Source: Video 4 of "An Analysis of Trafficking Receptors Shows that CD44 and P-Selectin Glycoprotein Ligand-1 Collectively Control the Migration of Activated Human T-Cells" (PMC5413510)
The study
The authors look for glycoproteins on activated human T cells that bind E-selectin, an adhesion molecule of inflamed endothelium, and test candidates (CD44, PSGL-1, CD43) by siRNA knockdown in primary T cells.

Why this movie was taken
It is one of a set comparing knockdowns with a scrambled-siRNA control in a parallel plate flow chamber. Here the T cells, activated in culture, were treated with bromelain to strip surface proteins, transfected with CD44 siRNA, and used 24 h later. They are perfused (10^6 cells per ml, with calcium) over a confluent monolayer of CHO cells expressing E-selectin (CHO-E). Single panel, transmitted light; no fluorescent marker is mentioned. By the methods, shear stress starts at 0.3 dyn/cm² for 2 min, then rises every 30 s from 1 to 5 dyn/cm²; which frames match which step is not marked. Recorded at 1 frame per second, displayed at 5. No clock or scale bar is visible in the first and last frames.

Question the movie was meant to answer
How do CD44-siRNA T cells interact with the E-selectin-expressing monolayer under flow, and does this change as shear stress changes?

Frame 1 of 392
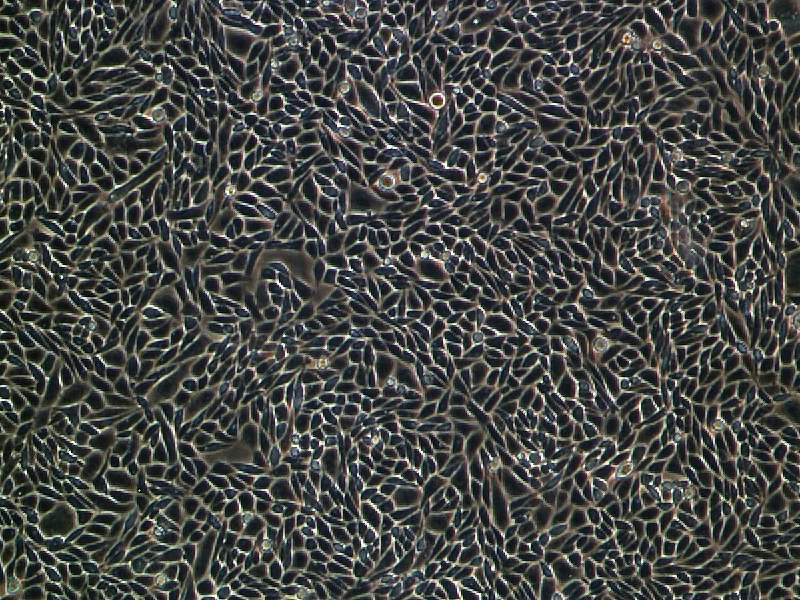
The CHO monolayer is in place as an E-selectin-presenting floor, with few if any T cells yet engaged. Its polygonal and spindle-shaped cells lie border to border, a few spread broadly, so a T cell reaching the floor almost anywhere would meet CHO surface. Scattered round, refractile cells sit on the sheet. They could be early T cells, but dividing or loosely attached CHO cells look similar, and a single frame cannot separate them.

In inflamed vessels, endothelial E-selectin catches passing leukocytes through its calcium-dependent lectin domain, which binds sialylated, fucosylated glycans such as sialyl Lewis x. These bonds form and break within fractions of a second to seconds, so a captured cell rolls as new bonds at its front replace those released at its rear. Shear delivers cells and turns them, but also loads the bonds.

On activated T cells, CD44, PSGL-1 and CD43 are candidate carriers of those glycans. Bromelain probably removes existing surface protein so that CD44 siRNA can limit its replacement. If CD44 carries much of the binding, fewer cells should tether, or they should roll faster and detach at lower shear; if PSGL-1 and CD43 suffice, rolling should persist. Judging the size of any loss needs the scrambled-siRNA control.

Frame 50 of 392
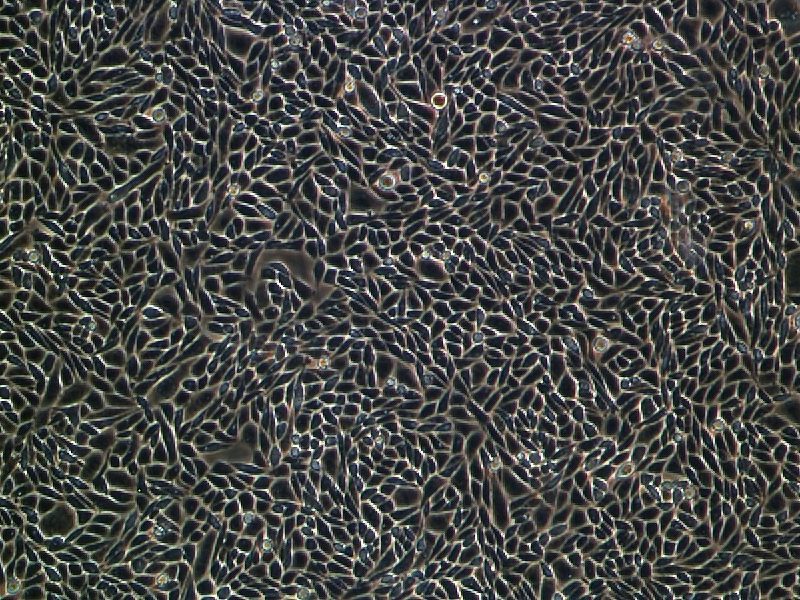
Flow has probably begun, but the CHO-E sheet has not visibly captured a stream of T cells in these first 49 s or so. Several small refractile round cells shift by a fraction of a cell diameter in the same direction within the first few seconds, then hold their new positions, while the flat cells and larger round cells beside them stay put. Shear drag would do this to cells that stand proud of the sheet on a narrow attachment, leaning them until their anchorage balances the load.

Holding still for tens of seconds is unlike selectin rolling, so most of the round cells noted at the start are probably loosely attached or dividing CHO cells, although arrested T cells remain possible.

The lack of accumulation cannot yet be blamed on CD44 loss. The T cells may still be in the tubing or passing untethered, and a fast transit could be missed at this frame rate.

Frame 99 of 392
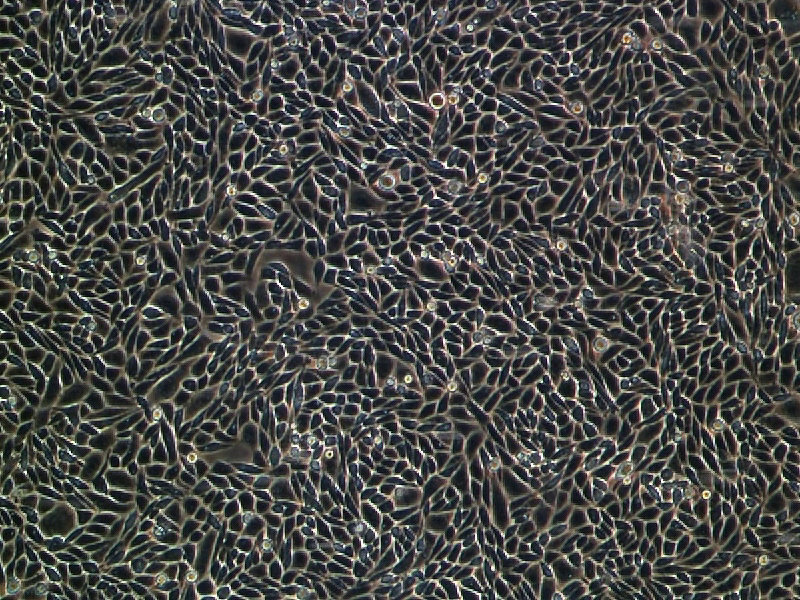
CD44-siRNA T cells are now reaching the CHO-E floor, and some are being captured. New small refractile round cells appear over about the last 30 s, scattered singly across the sheet, while faint streaks suggest others pass too fast to be resolved. This supports the earlier suspicion that T cells had not yet arrived in number.

Captured cells behave differently from one another. One appears to travel three or four cell diameters downstream in about 8 s, consistent with rolling; another apparently slows over successive seconds, and several creep or hold. Each is probably held by a few E-selectin bonds, with slowing as more form. The near-stops could reflect many bonds at low shear, or snagging on protruding CHO cells.

Tethering therefore survives CD44 siRNA, either through residual CD44 or through other ligands such as PSGL-1 and CD43. How much was lost still needs the scrambled-siRNA control, and calcium chelation would test selectin dependence.

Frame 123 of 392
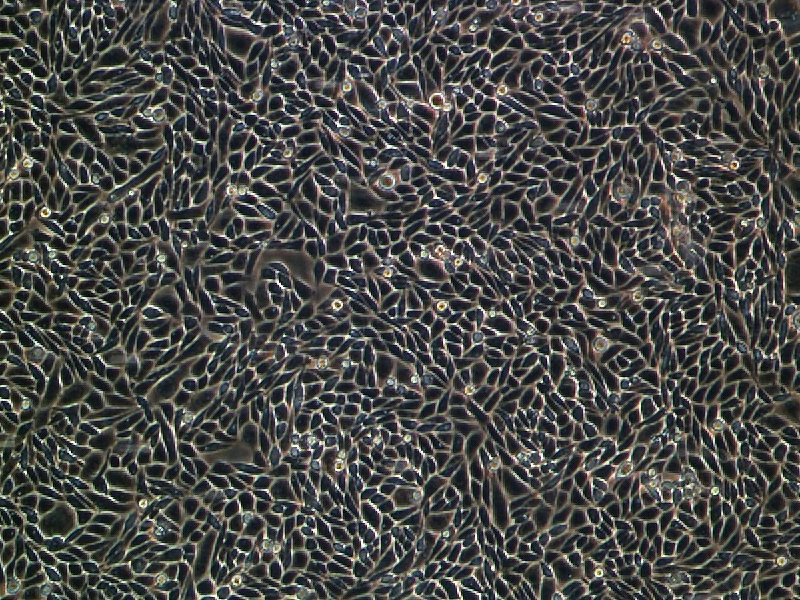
CD44-siRNA T cells are now rolling slowly on the CHO-E sheet, which strengthens the earlier case for selectin tethering. Small round cells advance in the shared flow direction by about one to five of their own diameters in 24 s, while larger round cells beside them, probably rounded CHO, stay fixed. If a T cell is about 10 µm wide, that is roughly 0.5 to 2 µm/s, far slower than the faint streaks of passing cells, so bonds must be carrying most of the drag.

Their progress is uneven. One cell beside a large fixed cell creeps for about 16 s, covers nearly three diameters in the next 4 s, then slows again. Probably a few load-bearing bonds fail together before new ones form, though uneven CHO surfaces or patchy E-selectin could also do this.

Another T cell enters from upstream and keeps rolling, so recruitment continues. Residual CD44 or other ligands evidently suffice here; nothing yet marks a shear step.

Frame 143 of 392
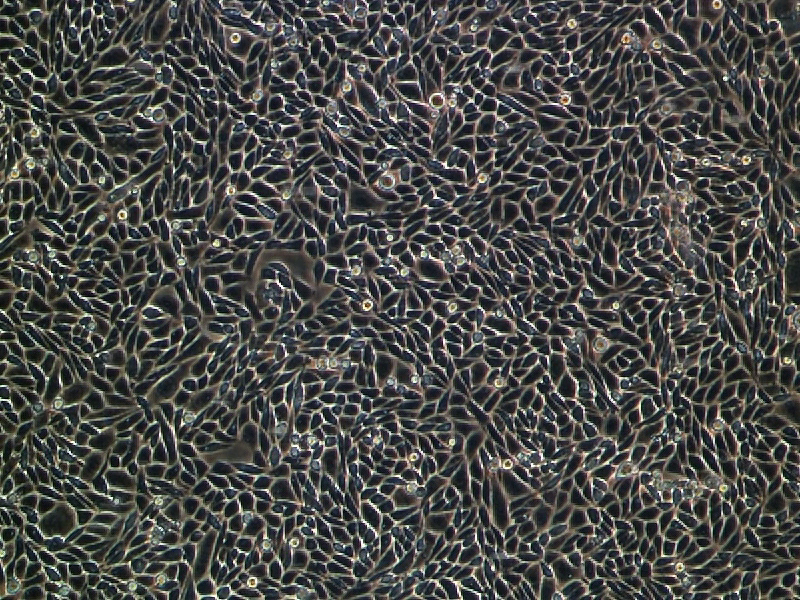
CD44-siRNA T cells keep joining the CHO-E sheet and rolling over it, so capture and bond turnover still balance the drag. More small refractile cells are scattered across the sheet than 20 s ago, and those that can be followed advance about one to three of their own diameters, within the earlier speed range. Of two T cells riding level with each other, the upstream one rolls almost steadily for three diameters, while the other barely moves for about 10 s and then advances about one. Under the same flow, that difference probably reflects local bond number, ligand density or contact geometry.

One T cell probably skips about nine diameters in 3 s, moves about three more over the next 4 s, then holds just past a fixed round cell. A separate newly landed cell could explain the long jump.

With no collective acceleration or loss, a shear step is not evident, and residual CD44 or other ligands still support rolling.

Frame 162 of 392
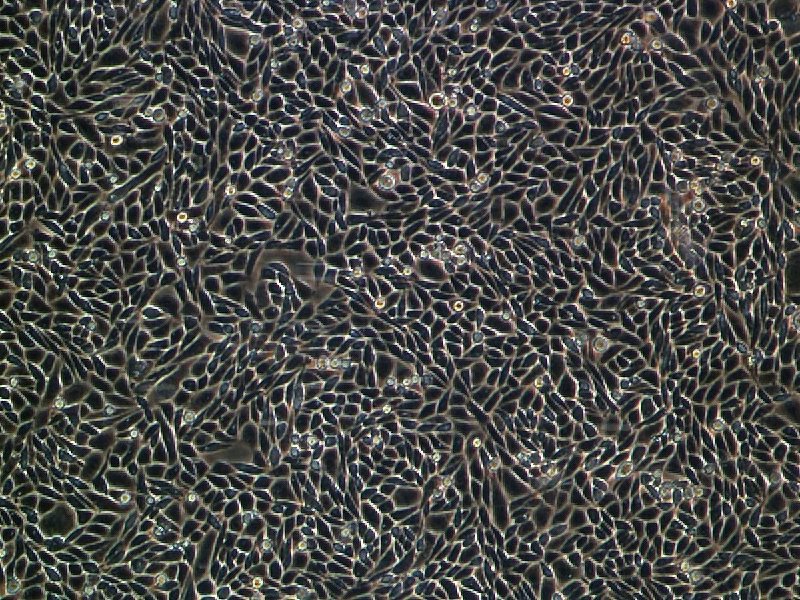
CD44-siRNA T cells keep rolling, and bond turnover now shows best as speed changes within single cells. One T cell nearly stalls for about 7 s partway through a four-diameter advance, then moves on. A neighbour slows until it holds for the last few seconds, while a third barely moves at first, then covers about five diameters in 13 s. Speeding up and slowing down at the same time under shared flow points to local bond number and ligand or E-selectin patchiness, rather than a shear step.

A T cell entering from upstream covers about five diameters in 9 s, roughly 5 to 6 µm/s if it is 10 µm wide, which widens the earlier range. It may have formed fewer bonds so far. Another appears downstream and immediately creeps, so capture continues.

If the full 4.5 min protocol lies within this recording, the first step could come anywhere from about 120 to 240 s, so lasting resistance to higher shear is untested. Tethering still does not reveal which residual ligand carries it.

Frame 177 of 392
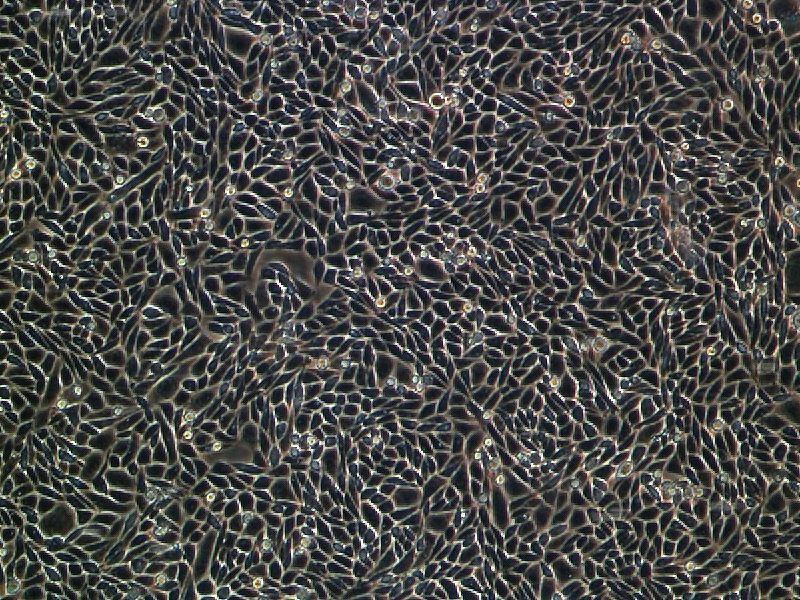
CD44-siRNA T cells are still rolling slowly and unevenly on the CHO-E sheet, with bond turnover carrying the load. Those that can be followed advance about one to three of their own diameters in 15 s, or 0.7 to 2 µm/s for a 10 µm cell, while at least one holds its place.

Their timing differs. One T cell covers more than half of its three-diameter advance in the first 3 s, then decelerates for the remaining 12 s, as if adding bonds. Another moves nearly two diameters over 7 s and then almost stops. A third near the downstream edge barely moves for about 10 s, then steps about two diameters within 3 s, probably when its load-bearing bonds at the rear fail before new ones take hold.

Such opposite changes argue against a shear step strong enough to dominate, although a small one could be hidden. New round cells among the rollers suggest continued capture, and there is no mass detachment. CD44 knockdown has therefore not abolished E-selectin engagement here; its quantitative effect remains open.

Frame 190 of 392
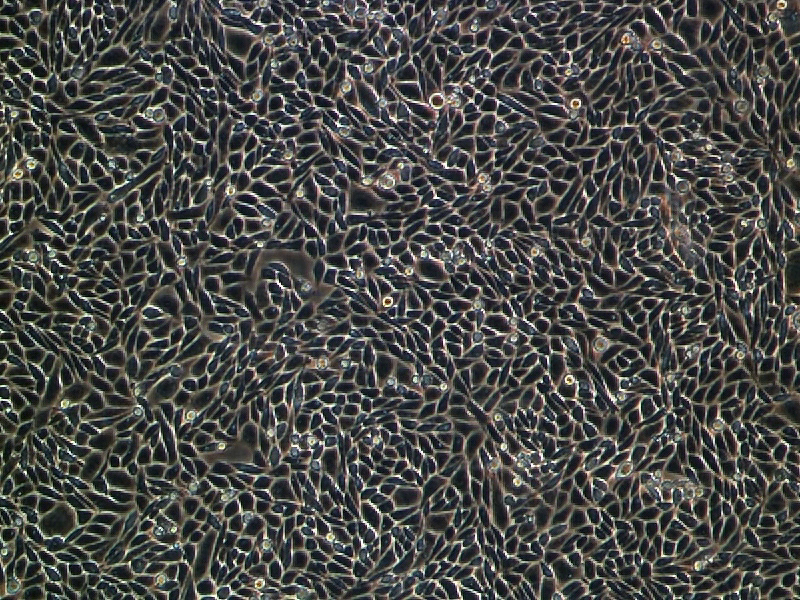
Several CD44-siRNA T cells speed up at nearly the same time, the first sign in this movie that shear may have stepped up. Three that had crept less than about one and a half of their own diameters over the first 6 s then appear to jump ahead. One covers about four diameters in the next 3 s and can no longer be followed, another advances five or more by the end, and a third probably travels further still. A fourth holds for about 9 s, then moves just over one diameter. A step from 0.3 to 1 dyn/cm² would more than triple drag, breaking the load-bearing bonds of weakly tethered cells sooner; coincident local slips remain possible.

The response is not universal: one T cell keeps creeping (about two diameters in 13 s), some round cells stay fixed, and a newcomer slows almost to a stop within 4 s. E-selectin tethers therefore still form and hold for part of the population, with no mass detachment.

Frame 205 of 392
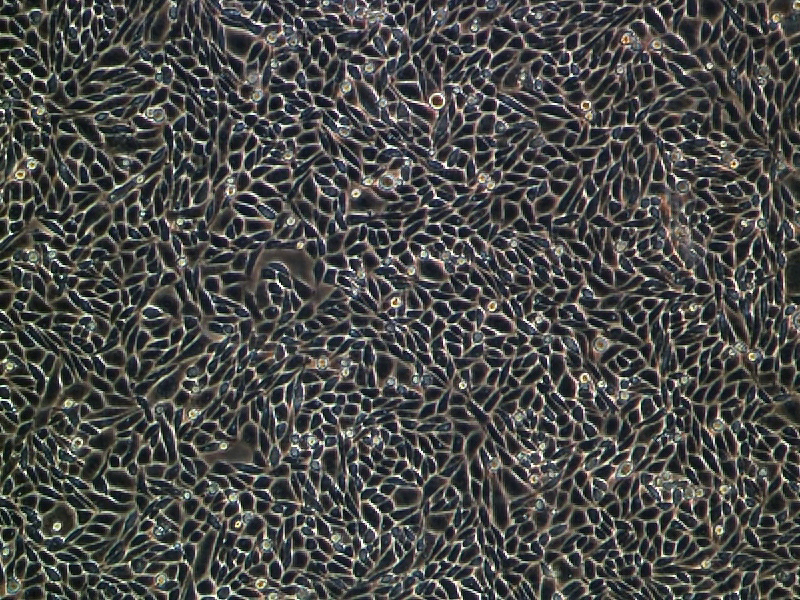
CD44-siRNA T cells are still rolling, but on average faster than before the near-simultaneous jumps, so drag probably stayed higher. Of 38 cells followed across those jumps, 30 move faster afterwards; their mean rises from about 0.9 to 1.4 µm/s if a cell is 10 µm wide. Untethered cells streaming past support this: the longest of their streaks, which report flow speed in a fixed exposure, grow from about 8 cell diameters before the jumps to about 11. A shear step explains both better than local slips would.

The rise in rolling speed is modest, so bonds probably rebalance much of the added load. One T cell advances only about one of its own diameters in 15 s. Another covers about one and a half in the first 7 s and less than one in the next 8 s, as if adding bonds.

Capture continues too. One T cell first appears on open CHO surface between frames 195 and 197, then creeps about one diameter in 8 s, so enough bonds formed within about 2 s to brake it. E-selectin catch bonds, which strengthen under moderate pull in other work [PMC7878631], could help hold cells, but the movie cannot show this.

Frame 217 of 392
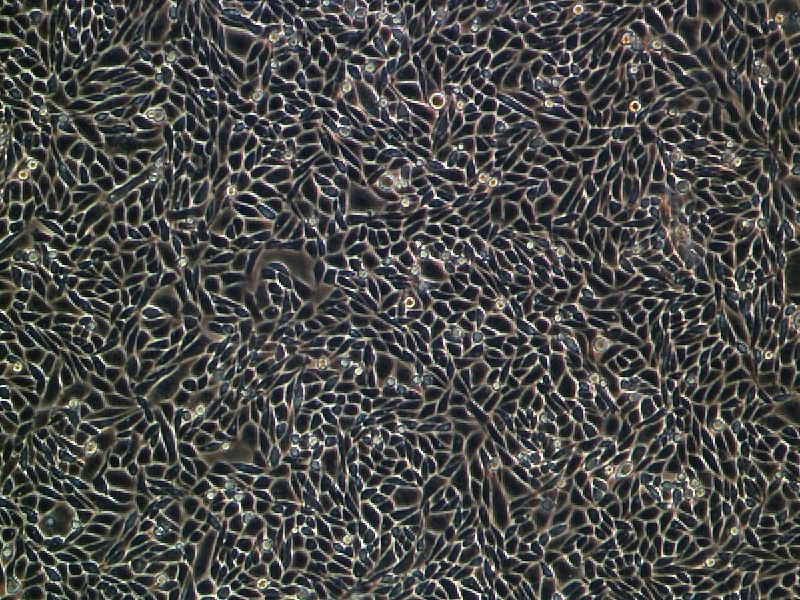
Three CD44-siRNA T cells speed up almost together around frames 213 to 215, so drag has probably risen again. One creeps about one of its own diameters over 8 s, jumps more than three in the next 2 s, then slows. Another, passing a large fixed round cell, already quickens near frame 210, then covers about three of its five diameters in the last 4 s. A third stays nearly still until it slips one diameter, then holds.

The response is widespread: between frames 210 and 214, about a third of nearly 60 cells that can be followed at least double their recent speed. It comes slightly under 30 s after the cluster before frame 190, close to the protocol's interval, so a second shear step is more likely than coinciding local slips.

E-selectin tethering largely withstands the change. Other rollers advance only about one diameter in 12 s, newcomers appear near the end, and there is no mass detachment. New bonds probably rebalance the added load after each slip, although one upstream cell can no longer be followed and may have let go before these jumps.

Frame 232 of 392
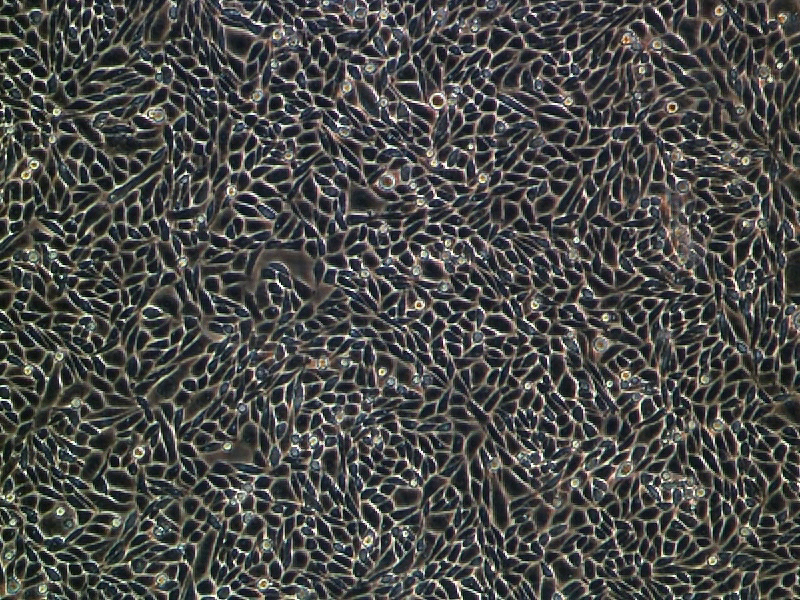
CD44-siRNA T cells keep rolling and pausing on the CHO-E sheet, but they now slip at different times, as expected if bonds break and re-form locally. One T cell covers more than three of its own diameters in 8 s (about 4 µm/s if 10 µm wide), then brakes to less than one in the next 7 s, probably as it gains bonds. Another barely moves for 8 s, jumps about two diameters within 2 s, then slows. A third, far upstream, starts almost still and moves fastest in the last 3 s.

The lack of synchrony gives no sign of a new shear step. If steps fell near frames 185 and 214, the next should come near frame 245, which would test that reading.

Of two T cells riding together, one can no longer be followed after 2 s while its neighbour holds for all 15 s, so probable detachment is individual. A newcomer appears by frame 225 and creeps about one diameter, so residual CD44 or other ligands still support capture.

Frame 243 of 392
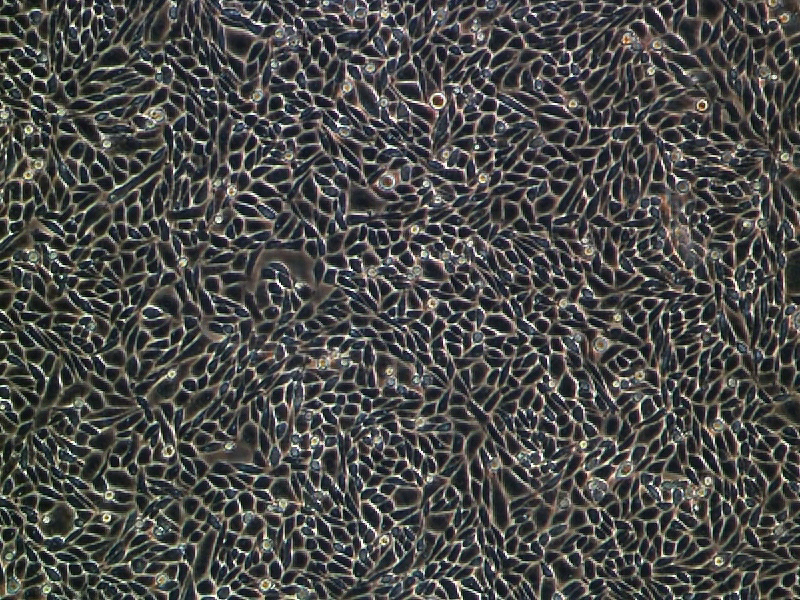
Several CD44-siRNA T cells slip almost together between frames 241 and 243, close to the predicted frame 245 and roughly 28 s after the last cluster. This strengthens the stepped-shear reading, though the step itself is unmarked. One T cell creeps about one and a half of its own diameters in 9 s, then moves as far again in the last 2 s. Two others, having held, each jump about one diameter, while a fourth lurches only slightly. Neighbouring rounded cells stay fixed, so the sheet itself has not shifted. Higher drag probably broke some load-bearing bonds sooner; whether new ones rebalance the load is not yet visible.

Capture continued just before this. One T cell travels about four diameters in 2 s, then brakes to well under one every 2 s, as if adding bonds. Another lands by frame 234 and barely moves. A third keeps moving fast, about seven diameters in 9 s. There is no mass detachment, so the remaining ligands still support tethering.

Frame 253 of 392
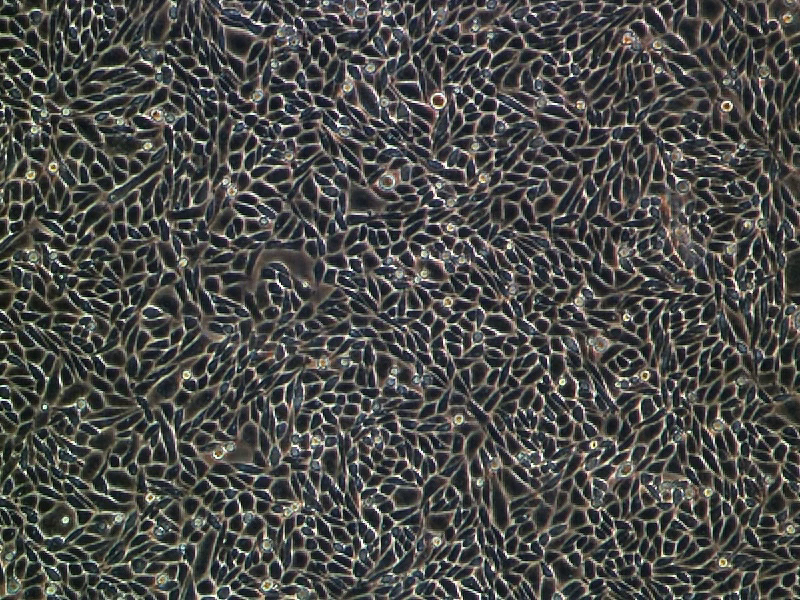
CD44-siRNA T cells mostly stay tethered and roll on after the slips at frames 241 to 243, so new E-selectin bonds appear to take up the load, though unequally. Two cells move fastest in the first 2 s and then brake; one ends about two and a half of its own diameters downstream, barely advancing in its last 3 s. A neighbour nearly holds for 3 s, then covers more than three diameters in 7 s without braking. Another creeps, jumps about three diameters between frames 248 and 250, then slows.

Other rollers advance only about one to one and a half diameters in 10 s, while the fastest covers about five. Several speeds exceed those seen before the slips, which fits higher drag but could reflect which cells can be followed.

A newcomer appears by frame 245 and slows as it rolls, so capture continues, with no mass detachment. If steps fell near 185, 214 and 243, shear may now be 3 dyn/cm², and the next step is due near frame 272. Residual CD44 or other ligands would then be sustaining rolling under increased load.

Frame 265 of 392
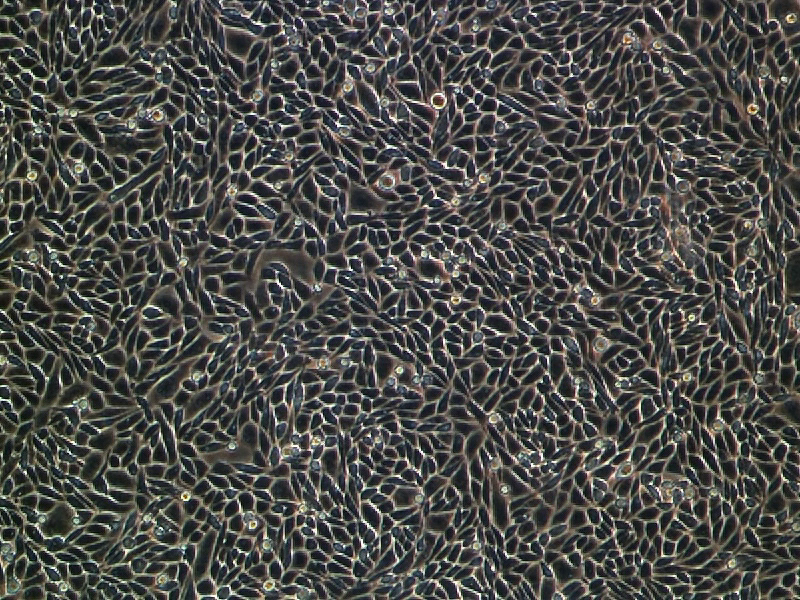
CD44-siRNA T cells remain tethered and roll at very different speeds, so bonds are still being replaced under what may be about 3 dyn/cm². One T cell creeps almost evenly through about one of its own diameters in 12 s, while another covers over four nearly as steadily (roughly 4 µm/s if 10 µm wide). Under shared flow, that contrast probably reflects how many E-selectin bonds carry each cell.

Others stick and slip. One accelerates until frame 261, then brakes; another nearly holds until frame 259, then jumps at least five diameters by 263 and slows again. Further slips fall anywhere from frame 255 to 265. This spread suits local bond failure better than a new shear step, and the predicted one near frame 272 is still untested.

One long-held T cell can no longer be followed after about frame 261, so it probably detached or jumped away. With no mass loss, residual CD44 or other ligands still support rolling.

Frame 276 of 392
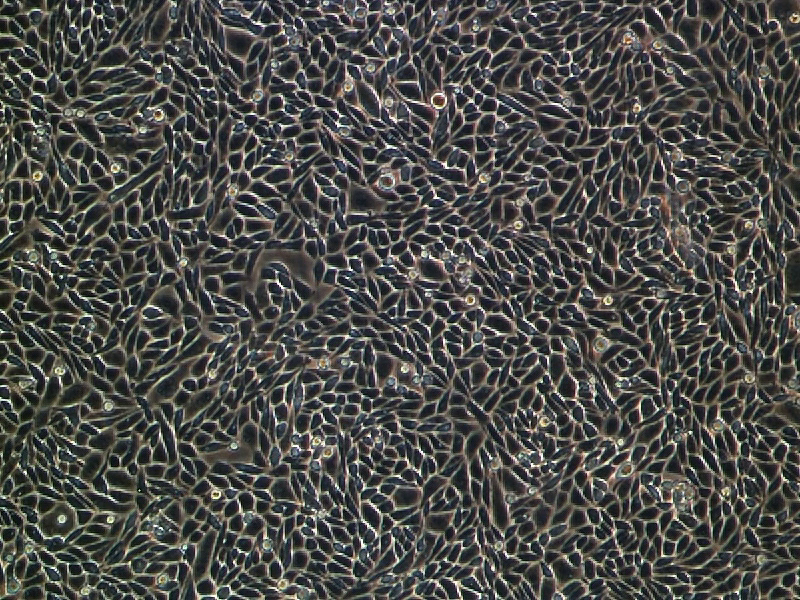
CD44-siRNA T cells slip together almost exactly when predicted, so drag probably rose again near frame 273. Two widely separated T cells each creep by no more than about two of their own diameters until frame 272, leap three to four within the next 2 s, then brake to about one. Cells that far apart are unlikely to share a patch of weak E-selectin, and this cluster follows the last by about 30 s. If the count is right, shear is now about 4 dyn/cm².

The braking suggests that new bonds quickly take up the added load. Other rollers advance more evenly, and one near a fixed round cell covers only about one and a half diameters in 11 s. One roller can no longer be followed after about frame 272 and may have detached.

A T cell that appears upstream by frame 271 covers about four diameters in 5 s, and there is no mass detachment. Residual CD44 or other ligands therefore still support rolling, less securely for some cells.

